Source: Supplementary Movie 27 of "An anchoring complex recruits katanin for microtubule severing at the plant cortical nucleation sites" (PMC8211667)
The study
The authors image living Arabidopsis thaliana cells to ask how katanin, a microtubule-severing enzyme, is directed to particular places in the cortical microtubule array, and whether the proteins Msd1 and Wdr8 play a part.

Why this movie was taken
It looks at places where one cortical microtubule crosses over another. The cell is from the wild-type comparison set, apparently paired with a wdr8 mutant movie; the genotype is inferred from movie order. According to the methods, interphase imaging used cotyledon pavement cells. Green is mCherry-TUB6 (microtubules); magenta is GFP-KTN1 (katanin catalytic subunit). Single panel, spinning or confocal time-lapse, 161 frames, printed clock from -68 s to 252 s, about 2 s apart. The authors set time zero at a microtubule crossover. Arrows and arrowheads were added by the authors. Scale bar 2 µm (value from the figure legend).

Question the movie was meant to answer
Where and when is katanin signal seen relative to a microtubule crossover, and what, if anything, happens to the microtubules there?

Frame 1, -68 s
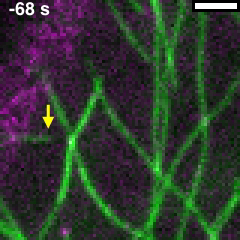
This is the cortical microtubule array of an Arabidopsis cell, probably a cotyledon pavement cell: microtubules held just beneath the plasma membrane, labelled by mCherry-TUB6. Plant cells lack centrosomes, so the array is organised locally, by nucleation from dispersed γ-tubulin complexes, growth and shrinkage at the ends, and encounters between neighbours. From other work, shallow encounters tend to bundle microtubules, whereas steep ones can end in catastrophe or a crossover. Katanin, an AAA ATPase whose catalytic subunit is tagged here as GFP-KTN1, can cut at crossovers and also frees daughter microtubules from their nucleation sites. Msd1 and Wdr8 are being tested as its guides to particular sites, and this apparently wild-type cell shows the crossover case with both present.

The array is sparse and criss-crossed, with several junctions already formed; brighter stretches are probably overlaps or bundles. The arrow marks the end of a faint, perhaps single, microtubule lying short of a brighter one at a steep angle. If it grows on, it could make the crossover set as time zero, 68 s from now; one frame cannot show growth. KTN1 forms no distinct focus at that end or the nearby junction. Its patchy haze beside the array is probably cytoplasmic enzyme, not microtubule-bound katanin.

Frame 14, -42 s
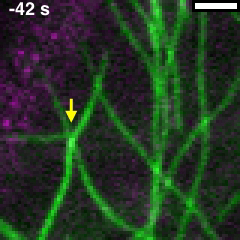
The arrowed microtubule is growing, which settles the earlier uncertainty. Its tip advances about 1 µm in 26 s, roughly 2.5 µm/min, probably by tubulin addition at a plus end, and by -42 s it has reached the brighter microtubule at a steep angle, close to a junction already there. Neither catastrophe nor passage beyond the partner is visible, so this is contact rather than a resolved crossover. Time zero is still 42 s away and may mark a later stage or another crossing.

The rest of the array is turning over too: other ends lengthen near the apex of the bright microtubule and beside the central bundle, while one at the lower right has lost its visible connection to a junction, probably by shrinkage.

KTN1 forms no distinct focus at the new contact. Signal near a lower junction at -46 s is gone by -42 s, too brief to show recruitment, and the cytoplasmic haze has faded, perhaps through streaming, focus or bleaching.

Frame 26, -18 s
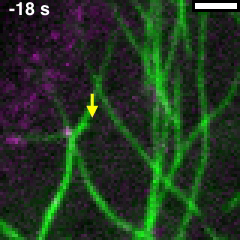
The arrowed microtubule has grown past its first contact. By the authors' arrow it advances another 1 µm or so in 24 s, again about 2.5 µm/min, running so close to the brighter microtubule that the two are not yet separable. The older polymer on that path fades from about -24 s, leaving a gap below the apex by -18 s. Shrinkage probably removed it, though severing at the junction followed by depolymerisation cannot be excluded. The first contact was therefore probably not the time-zero event: the diagonal microtubule still lies roughly 1 µm ahead.

KTN1 now appears as a small focus at the original junction, faint at -26 s and clear at -22 and -18 s. This suggests local recruitment, but no cut is resolved there.

Lower on the brightest microtubule, an extra polymer extends from about -36 s, brightening the stretch on the far side of one fixed point, and KTN1 marks that point from about -24 s. This looks like a daughter microtubule growing along its mother from a nucleation site, where katanin is known to go in other work (PMC10095862), but no γ-tubulin marker confirms it. Beside the central bundle, another microtubule lengthens until it meets a neighbour.

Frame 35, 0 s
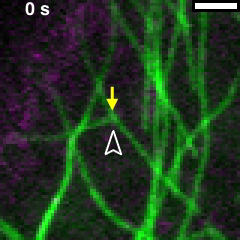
The arrowed microtubule has reached the diagonal one, making the contact the authors set as time zero. Its tip advanced about 1 µm in 18 s, roughly 3 to 4 µm/min; no segment beyond the partner is resolved yet. KTN1 forms no distinct focus there, so katanin is not visibly waiting at the site.

From about -12 s two microtubules separate beyond the original junction, the fainter arrowed one heading sideways and another growing back to the apex, closing the gap.

KTN1 at the original junction fades by about -8 s without a visible cut, and a brief focus at a lower crossover, seen from -8 to -4 s, also leaves both microtubules apparently intact. Katanin arrival therefore need not produce immediate severing. Meanwhile a microtubule from the central bundle grows across a neighbour, making another crossover without a clear KTN1 focus.

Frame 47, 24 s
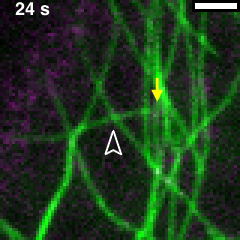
The arrowed microtubule has now clearly crossed the diagonal one, so the contact at time zero has become a true crossover. Its tip emerges beyond the partner by about 8 s and reaches the edge of the central bundle by about 20 s. It covers nearly 2 µm in 24 s, slowly at first and then faster once clear; whether the crossing itself briefly held back tubulin addition is a guess. Beyond the bundle edge the tip is hard to separate from its neighbours.

Both microtubules remain continuous through the crossover, and KTN1 forms no distinct focus there. Presence of a crossover is therefore not immediately enough for visible katanin recruitment or cutting.

KTN1 does appear elsewhere: briefly at a junction beyond the bundle around 8 to 12 s, then gone without a resolved cut, and from about 20 s where the diagonal microtubule meets the bundle, spreading along the overlap by 24 s. No break is visible there yet. Other ends nearby also lengthen, so new crossings keep forming.

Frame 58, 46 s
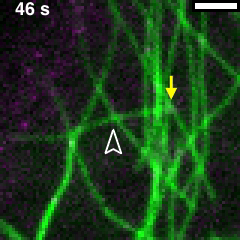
The new crossover stays intact for its first 46 s. Both microtubules remain continuous there and KTN1 forms no distinct focus, so the crossover alone has not yet brought in enough katanin to see. Meanwhile the crossing microtubule keeps growing. By the authors' arrow, its tip moves about 0.7 µm through the crowded bundle to its far edge in 22 s, roughly 2 µm/min, although overlap hides the exact end.

The diagonal partner's far stretch beyond the bundle, still visible at about 36 s, has mostly gone by 42 s. Losing nearly 2 µm so quickly fits depolymerisation after catastrophe. The KTN1 seen along the overlap at 24 s had faded by 28 s, before this loss; a cut could have contributed, but no gap is resolved.

Elsewhere, one end grows over 1 µm in about 12 s to meet another microtubule, and a short new branch projects from the bundle by 46 s. On the brightest microtubule, KTN1 keeps returning to the fixed point where the extra polymer begins, most clearly from 40 to 46 s. The polymer stays attached there, so this repeated binding has not visibly freed it.

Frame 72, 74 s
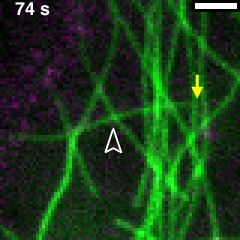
The crossover remains stable at 74 s. Both microtubules run unbroken through it and KTN1 forms no distinct focus. The crossing microtubule keeps growing, so its old crossover has not halted plus-end assembly. By the authors' arrow, its tip leaves the central bundle and advances about 1.2 µm in 28 s (2.6 µm/min), reaching the next bundle as a faint, probably single microtubule.

A curved microtubule below the original junction loses its visible continuity around 60 s, and the gap widens to more than 1 µm. The bundle-side end recedes most. No KTN1 focus appears there, so severing is possible, but two overlapping ends shrinking apart would look the same.

The extra polymer on the brightest microtubule is lost between about 62 and 68 s. Its far end goes first and the loss runs back to the KTN1 point, where the focus has gone by 64 s. That direction fits catastrophe at the growing end rather than katanin releasing the polymer from its origin.

The short branch from the central bundle lengthens by about 1.7 µm, showing sustained growth from there. A diffuse KTN1 patch drifts toward the second bundle from 60 s and touches it by about 70 s. Its movement suggests cytoplasmic material rather than recruitment.

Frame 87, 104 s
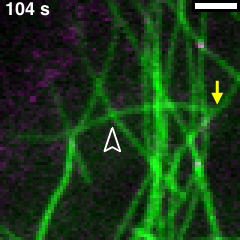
The crossover is still whole at 104 s: both microtubules run through it and KTN1 forms no distinct focus. The crossing microtubule keeps assembling, and its tip, by the authors' arrow, advances about 1 µm through the second bundle in 30 s (2 µm/min) to the diagonal microtubule beyond.

KTN1 is now more stably placed elsewhere. At a junction in the second bundle its signal persists from 80 to 104 s, beside the diffuse patch that drifted in, so some enzyme is probably retained on the microtubules. A focus lower in that bundle comes and goes, and another is sharp at 104 s on an upper crossover. No cut is resolved at any of them.

The broken curved microtubule keeps disassembling. Its junction-side end retreats nearly 1 µm, mostly early, and its bundle-side remnant is lost by 104 s, as expected if neither end was stabilised. The branch from the central bundle grows past that vacated place at over 3 µm/min.

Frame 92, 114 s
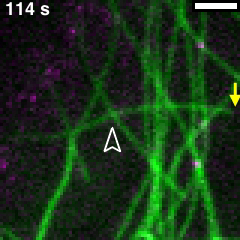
The crossing microtubule is still assembling at its far end while its crossover, now 114 s old, stays whole. Both microtubules run through the site and KTN1 forms no distinct focus, so the crossover alone still has not brought visible severing. By the authors' arrow, the tip leaves the second bundle and gains about 0.8 µm in 10 s, nearly 5 µm/min. That is faster than before, though the tip is faint and its position in the bundle was uncertain.

The diagonal microtubule it meets beyond the bundle shows no loss that can be trusted: the arrow covers part of it, and the stretches on either side remain. The tip therefore probably passes this partner without ending it, making one more crossover.

KTN1 stays at three other sites: the second-bundle junction, the lower focus there and the upper crossover. The first has now lasted over 30 s without a resolved cut, suggesting that katanin can remain bound before, or without, severing. The junction-side remnant of the broken microtubule has nearly stopped shrinking.

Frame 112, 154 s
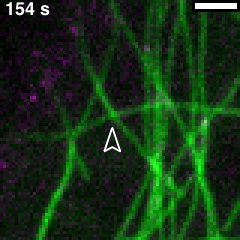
A microtubule disappears from a KTN1-marked crossover, but severing there is not the best explanation. At the upper crossover, the microtubule's far stretch dims by 116 s, its end reaches the junction at 118 to 120 s, and the part on the other side goes by about 124 s. It grew outward in that same direction earlier, so its plus end has probably undergone catastrophe and shrunk straight back through the crossover, more than 2 µm in about 8 s. The KTN1 focus is still present at 116 s and fades as the end passes, leaving the crossed microtubule intact. Katanin may simply lose its site when one partner goes, although a cut out of view cannot be excluded.

The marked crossover stays intact at 154 s, without a distinct KTN1 focus. Its diagonal partner brightens from the apex down to the crossover between about 134 and 154 s, probably as another microtubule grows along it and bundles. The crossing microtubule's tip has left the field by 120 s.

KTN1 persists at the second-bundle junction without a resolved cut, whereas the lower focus vanishes and its microtubule stays continuous.

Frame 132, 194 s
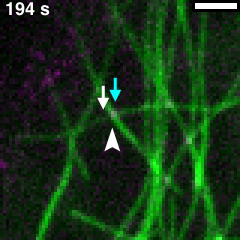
Katanin has now reached the marked crossover, long after it formed. The extra microtubule growing along the diagonal gets to the crossover at about 152 to 156 s and passes beyond it by about 164 s; KTN1 first forms a focus there at about 160 s, as that new tip goes through. The signal dips around 166 s, peaks at 170 s, dips again around 178 s and then stays strong from about 184 to 192 s. Recruitment therefore lags the first contact by more than two and a half minutes, and the early visits leave both microtubules continuous. Whether the new polymer changed the site's affinity for katanin is a guess, but the timing is close. By 194 s its tip is over 1 µm beyond, not yet clearly at the central bundle.

At 194 s KTN1 weakens and the crossing microtubule is fainter just on the junction side of the focus. The authors' paired arrows probably mark new ends made by severing, but no wide gap is open yet.

KTN1 leaves the second-bundle junction without a visible break and appears at crossings nearby. A new microtubule extends roughly 2.5 µm sideways from the base of the central bundle.

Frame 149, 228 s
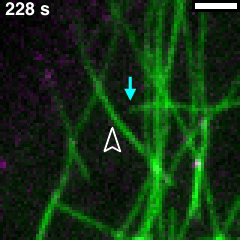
Katanin has very probably cut the crossing microtubule at the marked crossover, about 194 s after contact. KTN1 is gone by 196 s. By then the polymer between the crossover and the original junction, about 2 µm, has vanished, and the stretch beyond the junction follows by 200 s, over 4 µm in some 6 s. The opposite cut end retreats steadily toward the central bundle by about 0.7 µm in 34 s (1.3 µm/min). Given its earlier growth direction, the fast-shrinking side probably has an exposed plus end and the slow one a new minus end. Catastrophe alone would not readily produce two ends parting from the KTN1 site. The diagonal stays continuous.

Severing thus removes the crossing polymer and dissolves the crossover. Whether the diagonal's bundling protected it is a guess.

Elsewhere, a KTN1 focus persists low in the second bundle from 212 s. Between about 222 and 230 s one bundled polymer there shrinks from its far end back through this site, so KTN1 stays while a microtubule passes it in retreat. The sideways-growing microtubule reaches its bright neighbour by about 220 s, while that neighbour dims above the contact, probably through loss of one bundled polymer.

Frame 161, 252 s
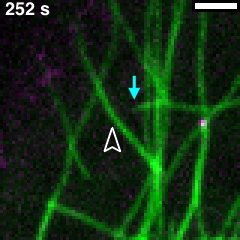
The severed crossing microtubule is still eroding slowly from its bundle-side end. By the authors' arrow, the end recedes only about 0.2 µm in 24 s (0.5 µm/min), slower than before, which supports the reading that it is a new minus end. The diagonal stays continuous through the marked site and KTN1 does not return, so the crossover remains resolved.

In the second bundle, a thin microtubule that crosses the KTN1 site is lost from one end to the other. Its far arm beyond the focus disappears between about 234 and 242 s, then the part between the focus and the central bundle by about 250 s, some 5 µm in 12 to 14 s (roughly 25 µm/min). This is a plus end shrinking back through the site after catastrophe, since the loss begins well beyond the focus. KTN1 weakens as the end arrives and is gone by 248 s, so its departure probably follows the loss of one partner rather than marking a cut. KTN1 strengthens at the junction above by 252 s, with no break resolved.

Ordinary end dynamics continue: the sideways microtubule retreats nearly 1 µm from its bright neighbour, then regrows to touch it by 248 s, probably after rescue.

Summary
Cortical microtubules assemble and shrink continually, making crossings that KTN1-containing katanin can remove. From -68 s, one microtubule grows at roughly 2 to 5 µm/min, meets the diagonal microtubule at 0 s and emerges beyond it by about 8 s. It keeps growing through two bundles and leaves the field by 120 s, while the crossover stays whole with no distinct KTN1 focus. An extra microtubule probably grows along the diagonal from about 134 s and passes the crossover at about 152 to 164 s. KTN1 appears there at about 160 s, flickers, and stays strong from 184 to 192 s. It is gone by 196 s, and the crossing microtubule is lost from the crossover back past the original junction by 200 s, while the opposite end retreats slowly toward the central bundle. This is very probably severing, exposing an unstable new plus end and a more stable new minus end. The diagonal survives and the crossover is gone. Elsewhere KTN1 visits other junctions. Microtubules lost there near 118, 226 and 242 s shrink from a far end straight through the KTN1 site, which fits catastrophe better than cutting.

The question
For the marked crossover, the movie gives a fairly clear answer. KTN1 is seen at the crossover itself, but only from about 160 s. Microtubules run unbroken through it in the frames from 8 to 192 s. The 184 to 200 s frames show strong KTN1, then its departure and the parting of the crossing microtubule; those from 200 to 252 s show the slow end receding and the diagonal intact. The moment of cutting falls at about 194 s. In general terms the answer is partial: this is one followed crossover, and KTN1 often visits without a resolved cut. The movie alone cannot test Msd1 or Wdr8, which needs the mutant comparison; a review reports that katanin recruitment to crossovers does not need them (PMC10095862).

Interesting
1. KTN1 first appears within seconds of an extra polymer passing along the diagonal, and the crossing polymer is then cut. The new partner might create a katanin-favourable site, or bundling might protect the diagonal. Confidence is low from one event; in other work the crossing, overlying microtubule is usually the one cut (PMC10095862). Here it is newer than the original diagonal but older than the added polymer. Test: score many crossovers by age, later arrivals and polymer cut.

2. KTN1 can stay at a junction without visible severing, notably in the second bundle from 80 s to beyond 154 s, and at two other sites it leaves as a shrinking end passes through. KTN1 loss together with microtubule loss is therefore not enough to call a cut; two ends must part from the site. Confidence is moderate, because bundles can hide cuts. Test: compare dwell times with an ATPase-dead KTN1 and use faster imaging.

3. The new ends behave differently: one side loses over 4 µm in about 6 s, while the other retreats at 1.3, then 0.5 µm/min. Rescue of the plus end, which CLASP promotes elsewhere (PMC10095862), would instead have multiplied microtubules; minus-end protection, perhaps by SPR2 (PMC10756542), could explain the slowing. The asymmetry is clear here, the mechanism a guess. Test: image end markers in *spr2* and *clasp* mutants.

